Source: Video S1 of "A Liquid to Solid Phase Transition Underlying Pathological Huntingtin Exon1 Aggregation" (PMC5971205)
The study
The authors use time-lapse fluorescence microscopy, together with correlative light and electron microscopy, to follow how huntingtin exon1 proteins with polyglutamine tracts of different lengths (25, 43 or 97) are organised in cells. Expanded polyglutamine tracts cause Huntington's disease, and the exon1 fragment is known to be prone to aggregation.

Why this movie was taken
It is part of the basic description of how the protein behaves in mammalian cells. HEK293 cells express 97QP-GFP: huntingtin exon1 with 97 glutamines and its proline-rich region, fused to eGFP at the C-terminus. Expression is induced with doxycycline. The single greyscale panel shows GFP fluorescence, so brightness reports the amount of the fusion protein. According to the methods, cells were generally moved to a widefield epifluorescence microscope (20x air objective, 37°C, 5% CO2) about 2 h after induction and filmed for 24-48 h at roughly one frame per 3 min. The exact interval and time span of this clip, and its scale, are not stated.

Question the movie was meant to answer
How do the amount and distribution of 97QP-GFP fluorescence change over time within an individual cell and any neighbours in view?

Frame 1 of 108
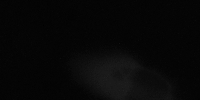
These HEK293 cells have begun making 97QP-GFP, and so far they hold it as a dilute, soluble pool. Doxycycline keeps the transgene on, ribosomes keep adding protein, and chaperones and degradation work against that supply. Each chain carries a flexible N-terminus, 97 glutamines, a proline-rich region and GFP. From other work, tracts this long can self-associate through many weak contacts and can also convert to β-sheet-rich amyloid fibres, both favoured by rising concentration. The movie asks how the protein redistributes as it accumulates: whether it stays dispersed, condenses into assemblies, and whether any assembly draws down the surrounding pool.

At this point the signal is so weak that it needs brightening to be seen, which fits early expression. The protein fills the cytoplasm smoothly, fading toward the thinner cell margin, with no bright focus that stands out from camera noise. A large oval region with less signal, bordered by a thin brighter rim, is probably a nucleus that partly excludes the fusion protein; a smaller dim patch nearby could be a second nucleus or a vacuole or organelle-rich area. The boundary between them suggests two touching cells, though one frame cannot settle that. Small assemblies below this resolution cannot be excluded.

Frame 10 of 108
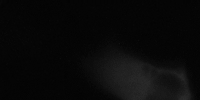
The cell is adding 97QP-GFP faster than it removes it, and the extra protein still stays dispersed. At equal brightening the cytoplasm is clearly brighter than at the start, but it remains smooth with no compact focus, so any threshold for visible assembly has apparently not been reached. Brighter cytoplasm at the far margin beyond the nucleus is broad and soft-edged, more like thicker or gathered cytoplasm than an inclusion.

Meanwhile the cell is motile. It extends a faint protrusion from its free edge, largely withdraws it, and shifts its body toward the nuclear end, probably through actin-driven protrusion and actomyosin contraction. The protein simply fills these changing shapes, as a mobile pool would. The presumed nucleus stays dimmer and looks rounder, so partial exclusion persists.

The small dim patch shifts and changes shape beside the nucleus, making a vacuole or organelle cluster likelier than a second nucleus. With cytoplasm apparently continuous around the large nucleus, one cell now seems more likely than two.

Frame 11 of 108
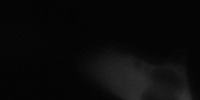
The 97QP-GFP pool remains dispersed over this single interval. The cell body looks slightly brighter, but one frame step is too short to separate new synthesis from thickness changes as the cell moves. The cytoplasm is still smooth, with no compact focus, so visible assembly has not begun.

The main change is in how the cell contents are arranged. The presumed nucleus and the small dim patch beside it have shifted slightly toward the cell body and the upper free margin, probably carried by cytoskeletal forces as the cell reshapes. A second dim zone now stands out beneath the nucleus, against the brighter body. It could be part of another nucleus, an organelle-rich area or simply thinner cytoplasm, and the view cuts it off. Its rather sharp border with the body leaves two touching or overlapping cells possible, so the earlier preference for one cell should be held more loosely.

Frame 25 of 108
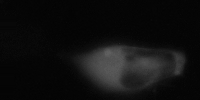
The cell has begun gathering some 97QP-GFP into a visible assembly while most of it stays dispersed. A small spot first stands out in the cytoplasm in frame 15, near the tapering end; it is absent in frame 14. It sinks toward the lower margin, is distinct by frames 17-18, and later lies near the upper margin. It is probably the same spot, carried by cytoplasmic movement. It is rounded and only slightly brighter than its surroundings (about 1.2 times at frame 25), and the cytoplasm keeps brightening, so synthesis still outpaces any drain into it. A loose, liquid-like condensate formed as concentration rises would fit, but roundness cannot exclude a small solid aggregate. Weaker spots in the far cytoplasmic rim may be further assemblies or local thickness.

A neighbour also becomes just detectable beyond the tapering end, as a very faint, even haze with its own outline. It carries far less protein and no focus, so it may have been induced weakly or late, or be thin or out of focus.

The cell also migrates and tapers into a trailing or probing process. With more of it in view, the dim zones look like the edges of one large nuclear region, correcting the suggestion of a separate zone beneath the nucleus and favouring one cell. The hazy centre is probably overlying cytoplasm, though a lobed nucleus remains possible.

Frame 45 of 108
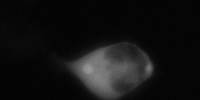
The cell keeps enlarging its 97QP-GFP assembly without emptying the soluble pool. The spot, which the authors label a "dim assembly", becomes larger and clearer but stays round, smooth and only modestly brighter than the cytoplasm, which also brightens. Synthesis therefore probably still exceeds removal, although cell rounding adds thickness and so some of the brightness. Loose packing and gradual growth favour a condensate over a dense fibrillar inclusion, but do not prove liquidity. A simple one-component condensate at equilibrium should hold the surrounding concentration near a plateau, and none is evident yet.

The assembly travels intact from near the upper margin toward the tapering process, probably carried by cytoplasmic flow. The nuclear end extends a thin protrusion, then withdraws it as the cell shortens. A focus in the rim there grows more compact, perhaps a second assembly or cytoplasm gathered by retraction. The hazy band between the dim nuclear lobes persists, so a lobed nucleus or overlying cytoplasm both remain possible. The stillness around the label is a held frame, not a pause in the cell.

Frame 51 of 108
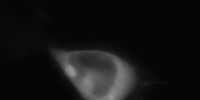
The assembly deforms without breaking as the cell reorganises around it. It stays nearly round while the nucleus advances toward the tapering process. By frame 51 it is oval, wedged between nucleus and cell margin, with its long axis along that margin. Probably the nucleus and cortex squeeze it, which would suit a soft, liquid-like condensate better than a rigid inclusion. A tilted or non-spherical solid aggregate, or motion during exposure, could look similar, so recovery of roundness would be a useful test. The surrounding cytoplasm remains bright, with no clear depletion.

Actomyosin and nucleus-linked cytoskeletal forces probably drive the rearrangement: the nucleus shifts toward the tapered end, cytoplasm thickens at the opposite end, and a thin fibre appears beyond it, perhaps a retraction fibre. The dim lobes now join in a curve around a cytoplasm-filled bay, favouring one indented nucleus over simple overlying cytoplasm. The rim focus fades and reappears along the nuclear border, so a second assembly remains uncertain.

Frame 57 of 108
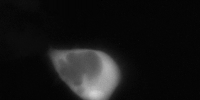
The cell carries its loose assembly away from the nucleus into the thicker cytoplasm, still without draining the soluble pool. The oval assembly stays beside the nucleus through frame 54, stretches and blurs along the margin in frame 55, then is gone from there by frame 56, when a broader, brighter focus sits at the cell's lower edge. Probably it was swept there. A weaker focus already lay near that edge, so the two may have fused, as liquid-like bodies can, but contact is not seen. Overlap in depth could look the same, and the view cuts off part of the new focus, so recovery of roundness cannot be judged.

The trigger looks mechanical: the free end draws out into a protrusion, then abruptly retracts between frames 54 and 55, probably by actomyosin contraction, and the cell rounds while its tapered tip stays anchored. Thickening probably explains much of the cytoplasmic brightening. The nuclear region becomes more deeply lobed, supporting a soft, indented nucleus, although vacuoles beside it could contribute to the scalloped outline.

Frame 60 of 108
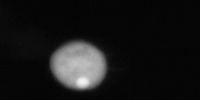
The cell is probably entering mitosis: it rounds up and appears to lose the barrier between nucleus and cytoplasm, so soluble 97QP-GFP floods the former nuclear space. The nucleus is still sharply excluded in frame 58, with less than half the cytoplasmic signal, is partly filled in frame 59 as the tapered tip pulls in, and is nearly level with the cytoplasm by frame 60. Such fast mixing in a near-spherical cell fits nuclear envelope breakdown with cortical actomyosin rounding. Remaining faint dim patches could be condensed chromosomes excluding the protein. Cytoplasm lying over a still intact nucleus, or rounding from stress, could look similar; division would settle it. The earlier retraction may then have been the start of mitotic rounding rather than ordinary motility.

The assembly survives this mixing. Now wholly in view, it is compact and close to round again, as a liquid-like condensate relaxing after deformation would be, though a reoriented solid remains possible. It looks brighter, but the cytoplasm brightens with it, leaving the assembly about 1.4 times its surroundings as before. Thickening of the rounded cell therefore explains most of the change, and compaction is not shown.

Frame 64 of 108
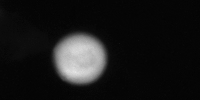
The cell is most likely in mitosis, gathering its chromosomes into a metaphase plate. The scattered dim patches of frame 60 give way to a dim band across the middle by frame 61, which is straighter in frame 62 and slightly bent in frame 63. Packed chromatin pushed to the equator by spindle microtubules would exclude 97QP-GFP in this way, while the soluble pool fills both sides. The cell also becomes nearly spherical, strengthening the case for mitotic rounding over stress, though no division is seen yet.

The assembly shifts along the cortex and stays compact through frame 63, so envelope breakdown did not disperse it. By frame 64 only a broad, weak brightening remains near its site, and the chromosome band blurs at the same step. Because both fade together, the cell contents probably rotated or moved out of focus. Rapid dissolution is an alternative, since some condensates dissolve in mitosis in other work; a compact spot returning at once would argue against it.

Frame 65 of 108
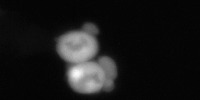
The cell has divided, confirming mitosis. Spindle forces have separated the chromosomes and an actomyosin ring has cleaved the cell into two touching daughters, though a thin midbody bridge could remain unseen. Each daughter holds a dim curved band open toward its outer pole, as late-anaphase or telophase chromatin excluding 97QP-GFP would. HEK293 cells in other work, including ones with huntingtin aggregates, take about 60 minutes to divide (PMC1750924). Here mitosis spans about six steps from the filling of the nucleus, so each step is probably nearer 10 min than 3 min if this cell divides at a normal pace.

The daughters bulge into smooth, dimmer blebs, probably where the cortex yields to contraction pressure. Soluble protein fills these, but no focus does.

Inheritance is unequal: both daughters receive the soluble pool, but only the lower one carries the assembly, near the cleavage side. Its immediate return favours rotation or defocus over dissolution at frame 64. One indivisible body would segregate this way by position alone, whether liquid or solid. Huntingtin aggresomes elsewhere ride with one spindle pole (PMC1750924), but this assembly's place near the cleavage side gives no clear sign of that. The weaker brightening beyond the lower chromatin could be a second assembly or cytoplasm in its curve.

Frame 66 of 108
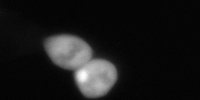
The daughters are leaving mitosis: within one step they have withdrawn their blebs and begun reshaping. In other cells, blebs retract when actin and myosin reassemble beneath the detached membrane, and the soluble 97QP-GFP that filled these probably flowed back into the cell bodies. The upper daughter draws out a tapered outer end and the lower one becomes angular, as if both are regaining adhesion and starting to spread. They remain pressed together at a narrow contact, where a midbody could persist unseen.

The chromatin has not yet visibly decondensed: a dim band still crosses the upper daughter, now broader and softer, and a fainter patch remains in the lower one. Whether nuclear envelopes have re-formed cannot be told from this.

The assembly stays in the lower daughter beside the contact, compact and still much brighter than its surroundings, so it passes through cytokinesis intact. The upper daughter shows no comparable focus. The weaker brightening beyond the lower chromatin fades into the cytoplasm, favouring thick cytoplasm over a second assembly.

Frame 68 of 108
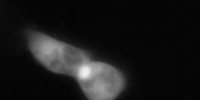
The daughters are returning to interphase, re-spreading on the substrate and probably rebuilding their nuclei. In the upper daughter, the dim chromatin band widens by frame 67 into a rounded, sharper-edged region, with a second dim lobe distinct by frame 68. This fits chromatin decondensing inside a re-formed envelope, as nuclear import swells the nucleus while 97QP-GFP stays largely outside. The lobes could be parts of one indented nucleus, though a vacuole could form the smaller one. The lower daughter's dim zone also broadens into a curve around brighter cytoplasm.

The upper daughter elongates away from its sister and extends a faint outer edge, probably by actin-driven spreading, while their contact holds. Its cytoplasm dims mainly because it flattens; drawdown of the soluble pool cannot be excluded.

The assembly remains compact and nearly round right at the contact, probably still in the lower daughter, although overlap there obscures the boundary. Its greater contrast partly reflects thinner cytoplasm, so growth is not established.

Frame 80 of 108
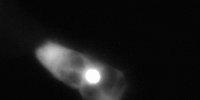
The lower daughter's assembly appears to switch state within a single interval. Through frame 79 it stays about one and a half to two and a half times as bright as its surroundings and seems to yield to them, turning from oval to nearly round and back, then becoming irregular between the nuclear lobes in frames 77-79. This strengthens the liquid-like reading, although an oval body turning in depth or going out of focus could contribute. By frame 80 it is intensely bright, round and sharp-edged, while the lower daughter's cytoplasm loses at least a third of its signal. Probably 97QP has nucleated a more solid, perhaps amyloid-like phase that captures soluble chains faster than synthesis replaces them. Brightness alone cannot prove fibres, and detector saturation and glare make its true density, outline and size uncertain.

The upper daughter acts as a control: the brightest part of her cytoplasm is unchanged across this step, so bleaching or a general fall in expression cannot explain the loss. This one-sided drawdown also places the assembly in the lower daughter and suggests that any remaining bridge passes little protein. Thinning or defocus could contribute, so continued depletion is the test.

Before the switch, both daughters re-spread with strongly lobed, 97QP-GFP-poor nuclear regions; the upper one then shortens and thickens. Frame 75 is blank, a missing image rather than a loss of protein.

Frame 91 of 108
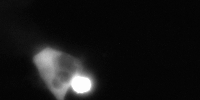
The lower daughter completes the switch: its assembly captures nearly all the visible soluble 97QP-GFP. By frame 81, one interval after it lit up, her cytoplasm has fallen to almost background, hiding its nucleus and outline, while the assembly, now labelled "bright assembly", appears clearly wider. This meets the depletion test and makes thinning or defocus unlikely. Leakage from a dying cell could also darken the cytoplasm, but the assembly's simultaneous growth favours capture.

Frames 81-90 hold one image, so frame 91 is the next time point. The assembly has gained only about 5% in width by then, as expected once its supply is limited to new synthesis, although saturation hides further packing. The cytoplasm stays dark, so new chains, if still made, are probably captured as they appear. Such a low residual pool suits a stable, probably fibrillar phase better than the earlier loose condensate. The slightly squared outline would suit a solid, but glare makes it unreliable. The assembly has also slid by more than half its width along the sister's flank.

The upper daughter keeps her dispersed pool and forms no bright assembly, so the conversion stays confined to one cell. She reshapes into a tapered process, her dim nuclear region still lobed or flanked by vacuoles.

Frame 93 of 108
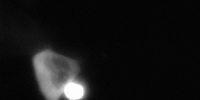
The lower daughter moves its bright assembly as one intact body, with no sign of it yielding. The assembly shifts by about half its own width along the sister's flank, toward her tapered process, yet keeps its size and the same slightly squared outline. The earlier loose assembly stretched and re-rounded when the cell moved, so this fits a stiffer, solid-like state, although saturation and glare hide its true edge and two steps are a short test. The drained lower cell is too dark to show whether it crawls, is pulled by its sister, or moves the assembly internally.

The upper daughter widens, pushing out a small side bulge in frame 92 that merges into a broader body by frame 93, probably by actin-driven spreading. Her cytoplasm becomes more even and slightly dimmer, most likely from thinning, since no focus forms to capture protein. Her dim lobes now sit within one larger, moderately dim oval, favouring a single lobed nucleus partly overlain by cytoplasm over separate vacuoles.

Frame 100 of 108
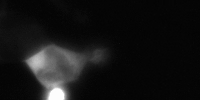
The upper daughter remains an actively crawling cell with a dispersed 97QP-GFP pool, while her sister's bright assembly still shows no clear yielding. She pulls in her tapered process by frame 97, and her cytoplasm gathers into a sharp corner. That corner meets or overlaps the edge of a faint neighbouring cell, which has brightened slowly without any focus, so the upper daughter may be held there by the neighbour as well as by the substrate. From frame 99 she pushes out the opposite side, and by frame 100 this is a thin, faint extension with a broader, ruffle-like tip, probably actin-driven. The dimmer cell body fits spreading, and the bright corner looks like thick cytoplasm rather than an inclusion because it is broad and follows the cell's shape.

Thin brighter lines divide her dim nuclear lobes in frames 97 and 98, then blur as the lobes shift. Cytoplasm in deep envelope folds would explain this, supporting one lobed nucleus.

The assembly slides beneath her and now looks narrower across, with its long axis turned. A rigid, slightly oblong body rotating would do this, but with its lower end out of view and its edge saturated, some deformation cannot be excluded. The surrounding cell stays dark, so no detectable soluble pool returns.

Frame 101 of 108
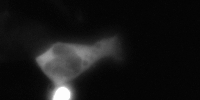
The upper daughter turns her exploratory extension into a leading edge and begins to move behind it. The thin process broadens in one step into a fan, and brighter 97QP-GFP-filled cytoplasm fills its base, probably as actin polymerisation pushes the front and cytoplasm follows. The opposite corner moves the same way and dims, so its adhesion, if it was one, is releasing or sliding, with some of its cytoplasm probably redistributed forward.

Her nuclear lobes are sharper: a rounded lobe and a larger one border the bright corner cytoplasm, consistent with one indented nucleus. A small round dim spot at the protrusion's base is more likely a vacuole, though a small nuclear fragment is possible.

Her lower end narrows to a neck at the bright assembly, which shifts in the same direction. Probably the sisters still adhere and she tows the dark cell, although independent movement is possible. The assembly shows no clear yielding, and her own pool remains dispersed, without a bright focus.

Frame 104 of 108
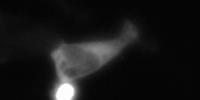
The upper daughter keeps moving along her protrusion: her front lengthens by frame 102, then forks in frame 103 into two thin arms, of which the upper is fuller by frame 104. Competing actin-driven edges would explain this. Soluble 97QP-GFP fills the thick region behind the front and forms no bright focus. Her rear corner advances at each step, and a short spike left at her upper margin is probably a retraction fibre, supporting adhesion release there.

Her nucleus moves forward, its largest part becoming a smoother oval, probably through cytoskeletal pulling or rotation. Small round dim patches trail near the neck and are darker than that oval, so some may be vacuoles after all; the single-lobed-nucleus reading should be held more loosely.

The bright assembly moves the same way but far less than her body, while the neck persists. This suggests her sister drags as an anchored load rather than being freely towed. The assembly keeps its oblong shape, and the dark cell shows no returning pool.

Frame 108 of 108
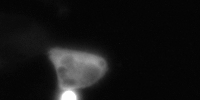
The upper daughter abandons her migration. Her upper arm collapses by frame 105, leaving only a faint thread at the front, and by frame 106 both arms are gone. Her blunt front then rounds back toward the nucleus. Probably the front failed to hold adhesion and actomyosin contraction pulled it in, while her rear corner, which sharpens outward by frame 108 against the faint neighbouring cell, and her contact with the sister still held.

As she thickens, cytoplasm probably overlies more of her nucleus, blurring the large oval. Several small dim patches, including one carried into the blunt front, stay distinct, favouring vacuoles for some, though nuclear lobes remain possible.

The assembly slips further out of view without visible yielding, and its cell stays dark. The sisters thus end in different states: one keeps a dispersed pool without a bright focus, the other has nearly all its visible protein captured. Since they inherited the same cytoplasm, rare nucleation, probably within the inherited loose assembly, best explains the split; fibres remain inferred. The neighbour, still many times dimmer than the dividing cell was, has no visible focus either, as expected if assembly needs a high concentration.

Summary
HEK293 cells keep making 97QP-GFP, and its state depends on concentration, self-association and rare conversion. The protein starts dim and dispersed (frame 1), largely excluded from the nucleus, and brightens. A weak assembly appears at frame 15, grows while the cytoplasm stays bright, and deforms and re-rounds as the cell moves (frames 51-60). This suits a liquid-like condensate, without proving one.

The cell rounds and probably loses its nuclear envelope by frame 60, then divides by frame 65. Only the lower daughter visibly inherits the assembly. Both re-spread. Between frames 79 and 80 her assembly abruptly becomes intense, and one interval later, by frame 81, her cytoplasm is almost at background. Probably a solid, perhaps amyloid-like phase nucleated and captured the soluble chains. The assembly then moves without clear yielding. Her sister crawls, reshapes and keeps a dispersed pool to frame 108. Real times are uncertain: the interval is unstated, frames 35-44 and 81-90 each hold one image, and frame 75 is blank. If mitosis took the usual 60 minutes or so for HEK293 cells (PMC1750924), each step is about 10 min, and the switch with its depletion took roughly 20 min or less.

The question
The movie answers this clearly for amount and distribution, in one family of cells. Fluorescence first rises as a diffuse pool (frames 1-14). Some then gathers into a dim, round assembly that coexists with bright cytoplasm (frames 15-79) and persists through division (frames 58-65). In one daughter it is then redistributed abruptly into a bright assembly, emptying the cytoplasm (frames 79-81, still dark at 108). The other daughter keeps diffuse protein without a bright focus (frames 80-108), which argues against bleaching. A faint neighbour brightens slowly but stays many times dimmer than the dividing cell and shows no assembly.

The material states are only partly answered. Deformation suggests a soft assembly and the later lack of yielding suggests a solid, but neither fluidity nor fibres are measured, and saturation prevents a reliable total, outline or size for the bright assembly. A higher-resolution companion movie from the study shows an intense spiky body and, separately, small smooth dim ovals, so the smooth bright disc here need not be its true shape.

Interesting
1. Inheritance may set aggregation risk. The daughter that receives the assembly is the one that converts, so it may act as the nucleation site. The unequal inheritance is fairly certain; the causal link is weak from one pair, and the study reports that only 35% of 97QP-GFP bright assemblies arose through a visible dim one. Test: follow many sister pairs, or dissolve or photo-damage the assembly before conversion.

2. The sister forms no visible focus although her pool looked similar to her sister's after division. She may be supersaturated but lack a nucleus, or sit just below threshold. Confidence is low, because cell thickness alters brightness, and a fluorescent tag can itself promote condensation and fibre formation of huntingtin exon1 (shown with RFP, PMC10825056). Test: calibrated confocal concentrations with a smaller tag, then seed her with a small assembly or fibres.

3. The converted cell's cytoplasm stays dark. New chains may be captured at once, or synthesis may have fallen as the cell sickened. The darkness is clear, but its cause is moderately uncertain. Test: co-express a separate soluble fluorescent protein with a viability dye, label newly made protein, and use FRAP on the assembly before and after conversion.

